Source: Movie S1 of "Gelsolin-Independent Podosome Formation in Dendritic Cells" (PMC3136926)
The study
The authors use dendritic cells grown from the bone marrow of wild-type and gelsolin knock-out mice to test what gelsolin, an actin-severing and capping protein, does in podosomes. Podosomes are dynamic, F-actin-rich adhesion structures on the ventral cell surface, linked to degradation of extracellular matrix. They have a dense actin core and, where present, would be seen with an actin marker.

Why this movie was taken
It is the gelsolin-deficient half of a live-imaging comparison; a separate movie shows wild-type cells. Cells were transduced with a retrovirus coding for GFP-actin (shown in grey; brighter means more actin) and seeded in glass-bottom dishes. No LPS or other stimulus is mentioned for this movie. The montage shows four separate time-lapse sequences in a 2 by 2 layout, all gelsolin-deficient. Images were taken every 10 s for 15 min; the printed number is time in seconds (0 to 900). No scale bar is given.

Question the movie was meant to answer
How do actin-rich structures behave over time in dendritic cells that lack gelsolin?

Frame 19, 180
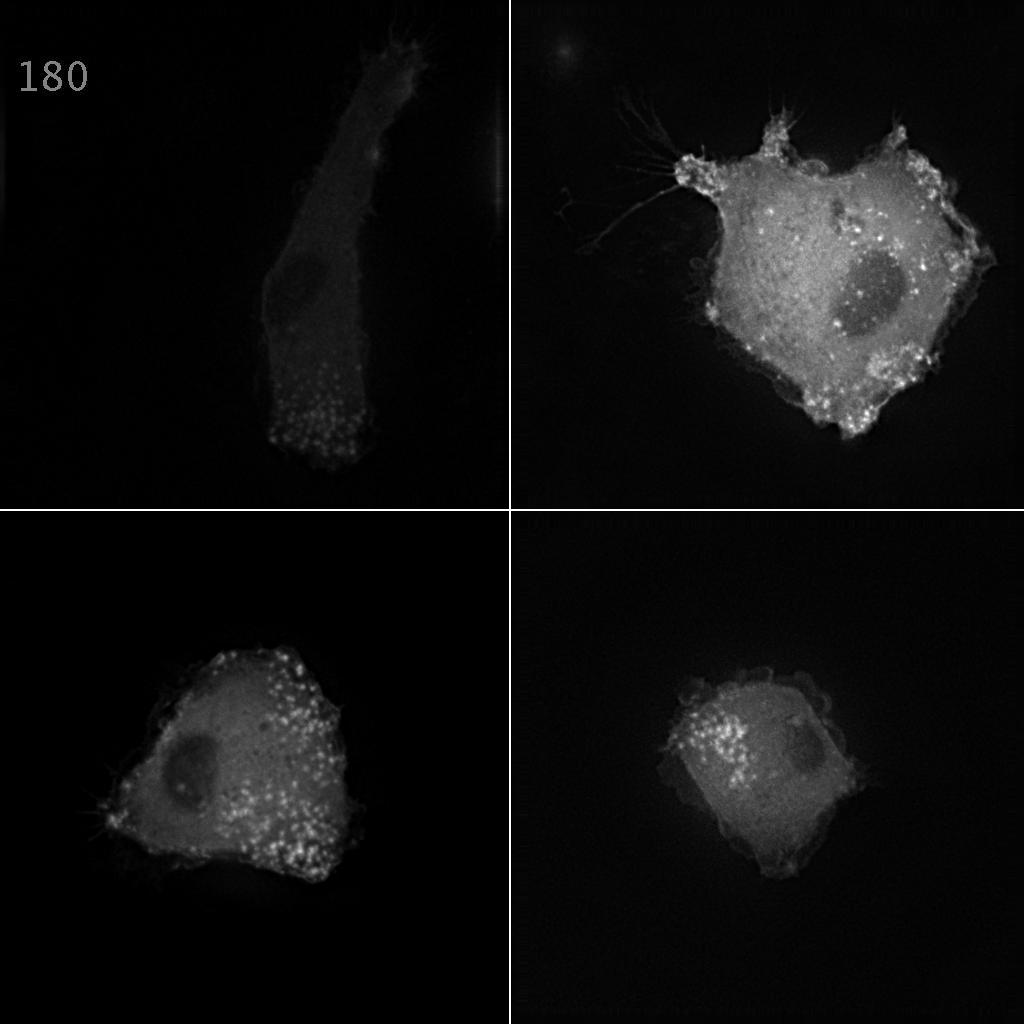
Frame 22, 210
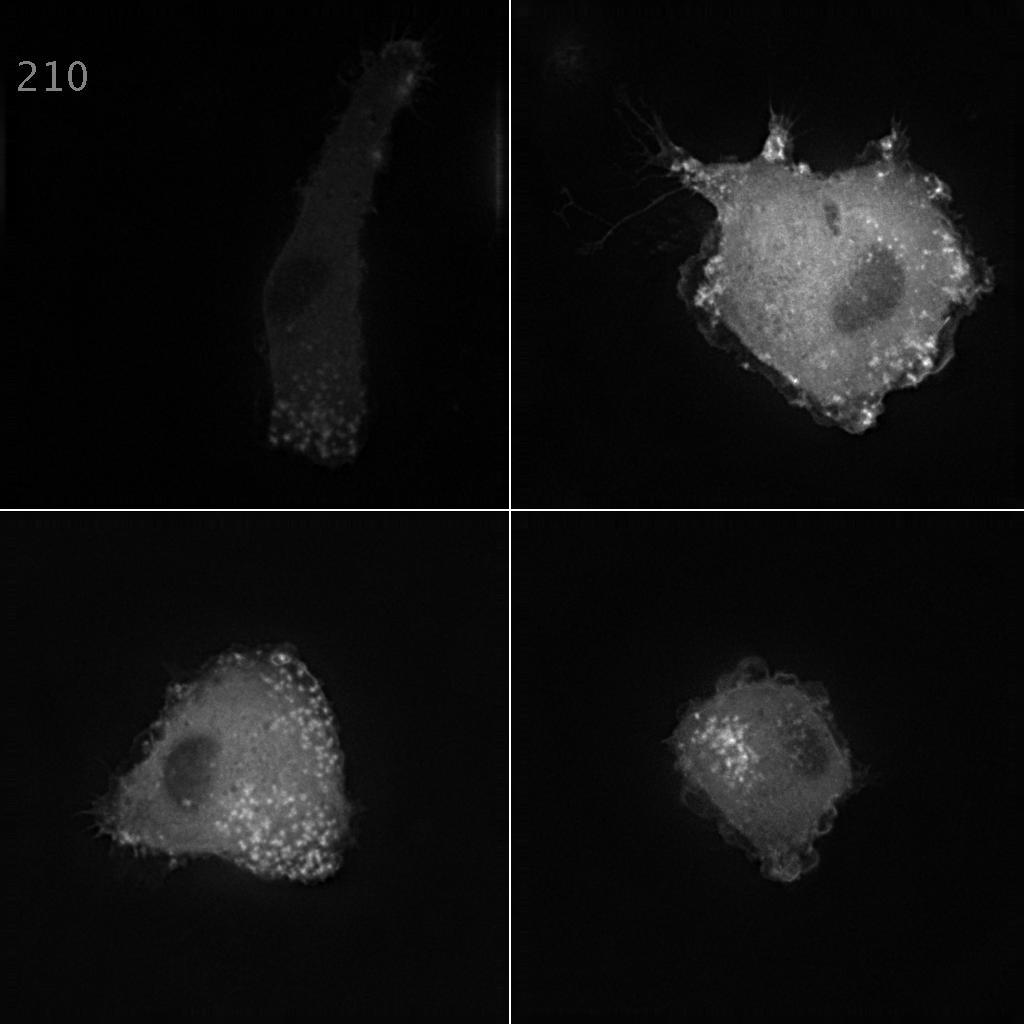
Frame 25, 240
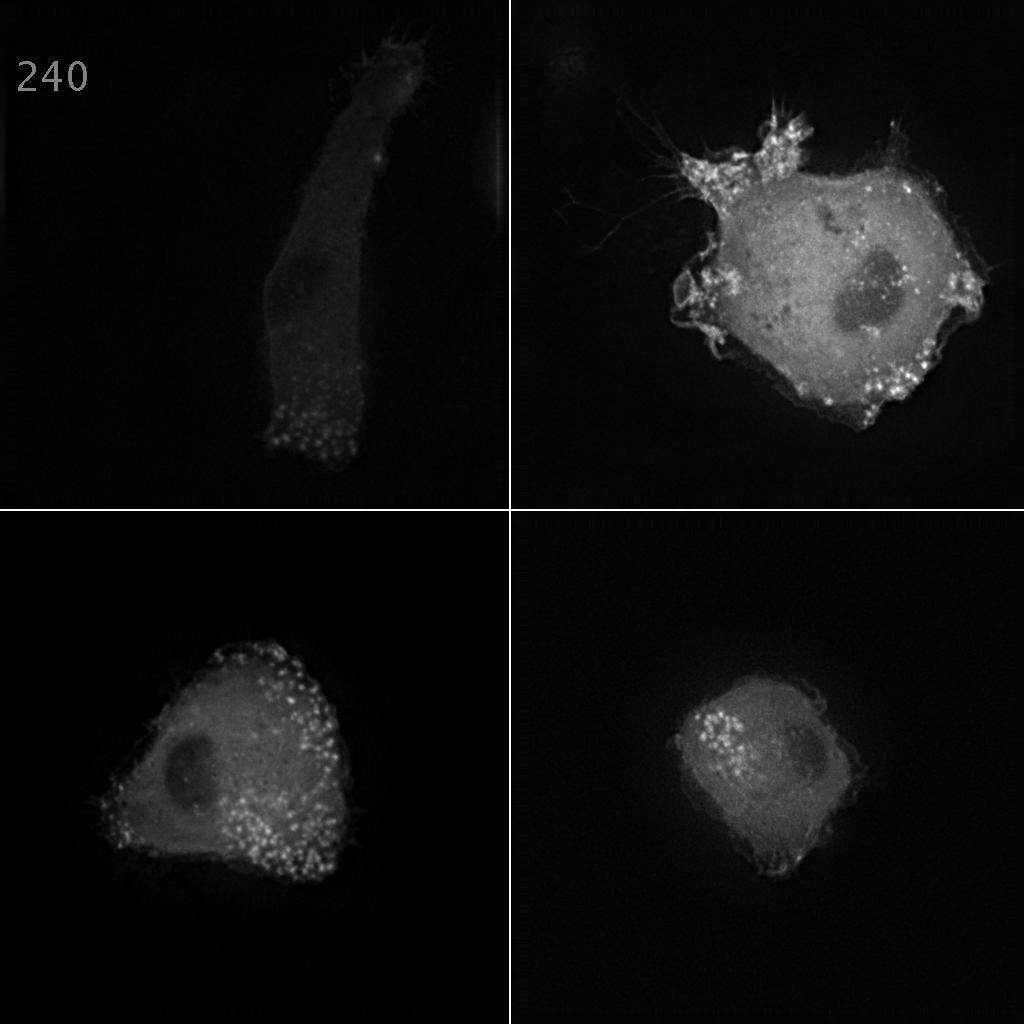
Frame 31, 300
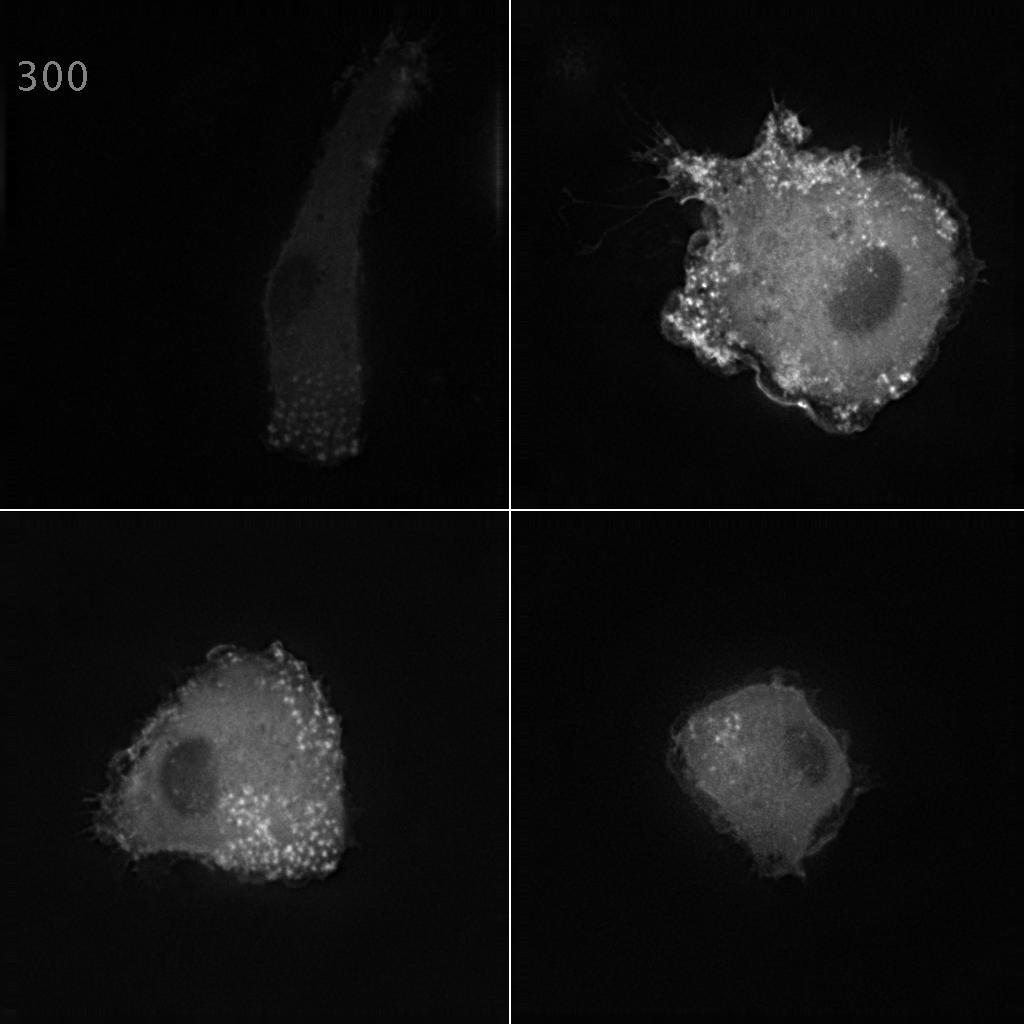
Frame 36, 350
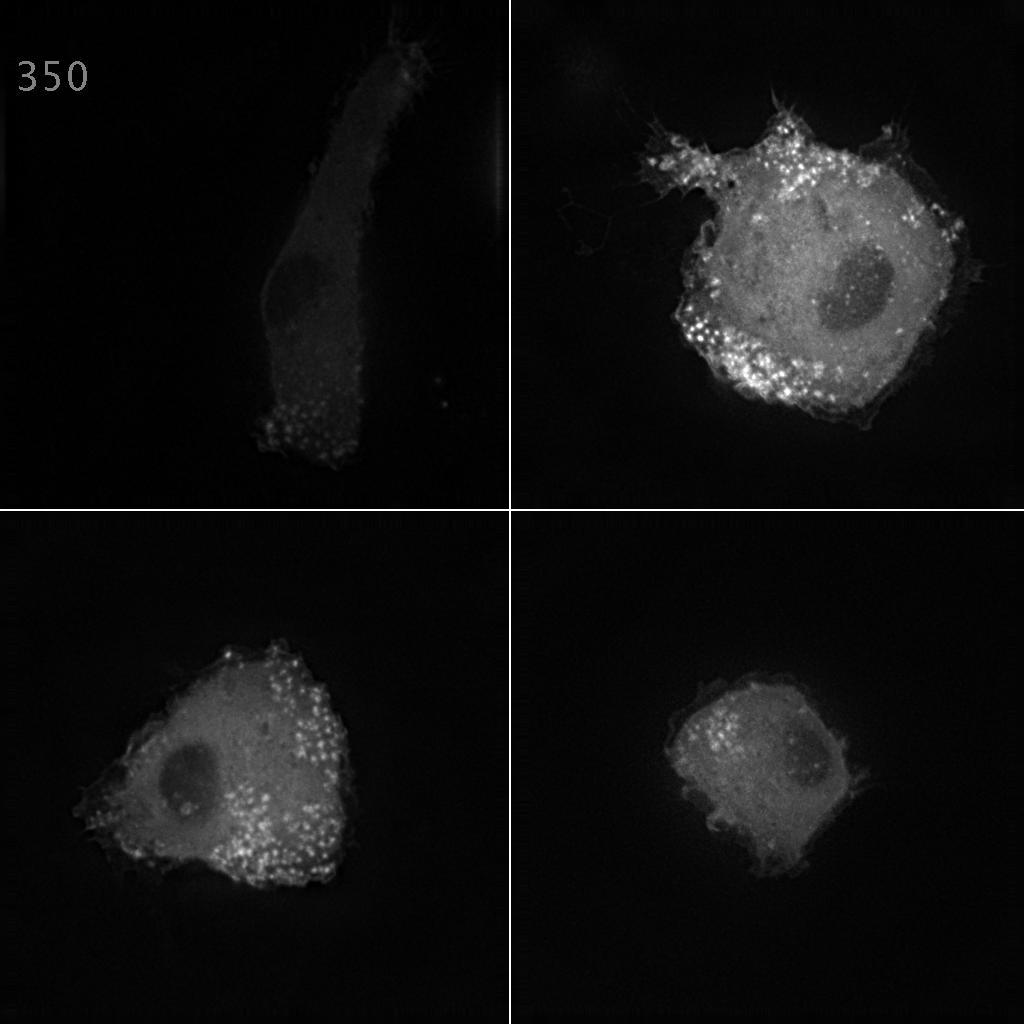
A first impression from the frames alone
Folded ruffles are replaced in place by a dense podosome-like group, twice along the same margin. Seen: a flank lamella curls into actin-rimmed loops (frames 24-26), and discrete dots occupy that spot by frame 29. A second bright folded rim appears further along the margin at frame 31, becomes a dense mass by frames 34-36 and resolves into separate bright cores by frame 42. The repeat makes chance overlap less likely. Inference: collapsing ruffles may deliver filaments, Arp2/3 or monomer that seed cores, or the lamella may lay down new ventral contact in which cores nucleate independently. Loss of gelsolin, which caps and severs filaments, could leave more ruffle filaments available, but this movie cannot test that.

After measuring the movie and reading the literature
Podosomes form behind an advancing, ruffling cell edge
In one dendritic cell without gelsolin, new groups of adhesion dots appear where the edge is advancing and ruffling, but the first dots lie behind the ruffle rather than on it, and one wild-type cell shows the same order, so the ruffle need not be the source of the dots.

Podosomes are short-lived actin-rich adhesion dots. The first reader saw folded ruffles on one gelsolin-deficient dendritic cell replaced, twice, by groups of such dots, and offered two explanations: ruffles supply material, or the lamella makes new contact where cores nucleate independently.

What cannot be tested comes first. One plane and one label cannot show attachment, height, or passage of actin from ruffle to core.

The two events are real. A flank lamella curls at frames 24-26 and holds a group of cores by 29; a lower-left fold at 31-33 is followed by separate cores by 42-44. Tracked cores on the flank rise from 1 at frame 22 to 16 at frame 29. 'Replaced in place' fails for the first cores in 2 of 2 events. Granular actin sits inside the flank lamella before it curls, and on the lower margin all cores at frames 30-35 lie more than 5 px inside the fold. Later, about half the flank cores do lie on the former fold line. A third group forms on the upper margin from a diffuse patch.

The edge advances on 4 of 4 measured lines while cores appear behind it and stay put. Across the whole movie of this cell the edge moved outward at 75% of 140 birth sites against 41% of matched points.

Some measurements favour the fold. Births near a prior fold on old ground exceed chance in 6 of 8 panels. In the main cell, new ground without a fold was not enriched (0.83x), and with a fold it was (4.09x), so I withdraw a claim that protrusion predicts equally well. Folds preceded births more than they followed them, but the interval excludes zero in only 1 of 8 panels. In that cell the excess is clear where the edge advances (0.57 and 0.30) and not established where it is steady (0.31 and 0.15, n=26; looser set 0.31 and 0.33, n=51). An edge passing a site leaves its fold in that site's past, so this timing does not show supply.

One wild-type cell shows the same order, so gelsolin loss is not required; frequency is untested.

The paper reports lifetime, not birth sites. The nearest known account places new dendritic-cell podosomes at the front of the cluster behind an extending lamella. What is left is the coincidence with folding. I put new contact at an advancing lamella at 65% and supply by the ruffle at 20%.

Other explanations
1. Ruffle actin, Arp2/3 or monomer is handed to cores: about 20%, raised after a check. For: births near a prior fold on old ground are enriched with an interval above 1 in 6 of 8 panels; excess of folds before births in the main cell. Against: first cores lie inside the fold in 2 of 2 events; timing excess not established at steady edges; early folds with few stable births; the upper-margin group came from a diffuse patch. The enrichment could also arise because podosome regions and ruffling regions are the same part of the cell; depth matching does not remove that.
2. Cores pre-exist under the ruffle and are uncovered: about 10%. For: granular spots visible before the fold in event 1. Against: much of the final core area was empty before the edge advanced.
3. Gelsolin loss makes the sequence possible: under 3%. Against: 1 wild-type cell shows it. Whether it is more frequent in knock-out cells is untested (1 event-bearing cell per genotype).
4. Artefact: under 5% for the events. The first fold detector mistook chains of cores for folds and was replaced; clipping affects frames 36-41.

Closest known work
Nearest: PMC3037472 (opened by keyword passages), myeloid-cell review: podosomes assemble at the lamellipodium/lamella interface, and new ones form at the front of the cluster to sustain the extending lamella. Same: place and relation to edge advance. Left as new: only the coincidence of a folding rim with a new group, in 1 knock-out cell (2 events) and 1 wild-type cell.
PMC3998073 (opened), dendritic cells: initiation begins with a burst of actin polymerisation. Same: fits granular actin before cores. Differs: no ruffle event in the passages read.
PMC1885947 (opened): dendritic cells lacking WIP have few podosomes and many unstable lamellae and ruffles. Same: ruffling and podosome states are opposed. Differs: compares genotypes.
PMC12111861 (opened), review: phagocytic podosomes first reported as actin puncta beneath advancing ruffled pseudopodia of macrophages. Same: puncta under a ruffled front. Differs: phagocytic cup.
PMC3206032 (opened): ventral actin waves with integrin, stated not to be podosomes.
PMC5765046 (abstract only): podosome rosettes arise de novo or by fission; different structure and cell.

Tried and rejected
Absolute blob thresholds found too few cores; replaced by tracks of 80 s or longer. Loose fold detector: enrichment in all 8 panels but it marked chains of cores, so not used for timing. Strict detector marked the visible folds at frames 24-26 and 31-33, still marked a few chains (frames 15, 40), and finds little in a dim panel (bottom-right knock-out, 11 px per frame). My earlier claim that protrusion alone predicts as well as folding was withdrawn after a check. At sites new to cores the before-after difference was small (0.58 and 0.50; chance 0.31 and 0.28; n=24). At retracting edges it reversed or vanished (n=9 and 23). Intervals in a check treat births as independent, so are too narrow. A supposed wild-type counterexample (upper-right lobe, folds but dim) was weakened: it later holds 5-16 tracked cores. No genotype comparison is made.

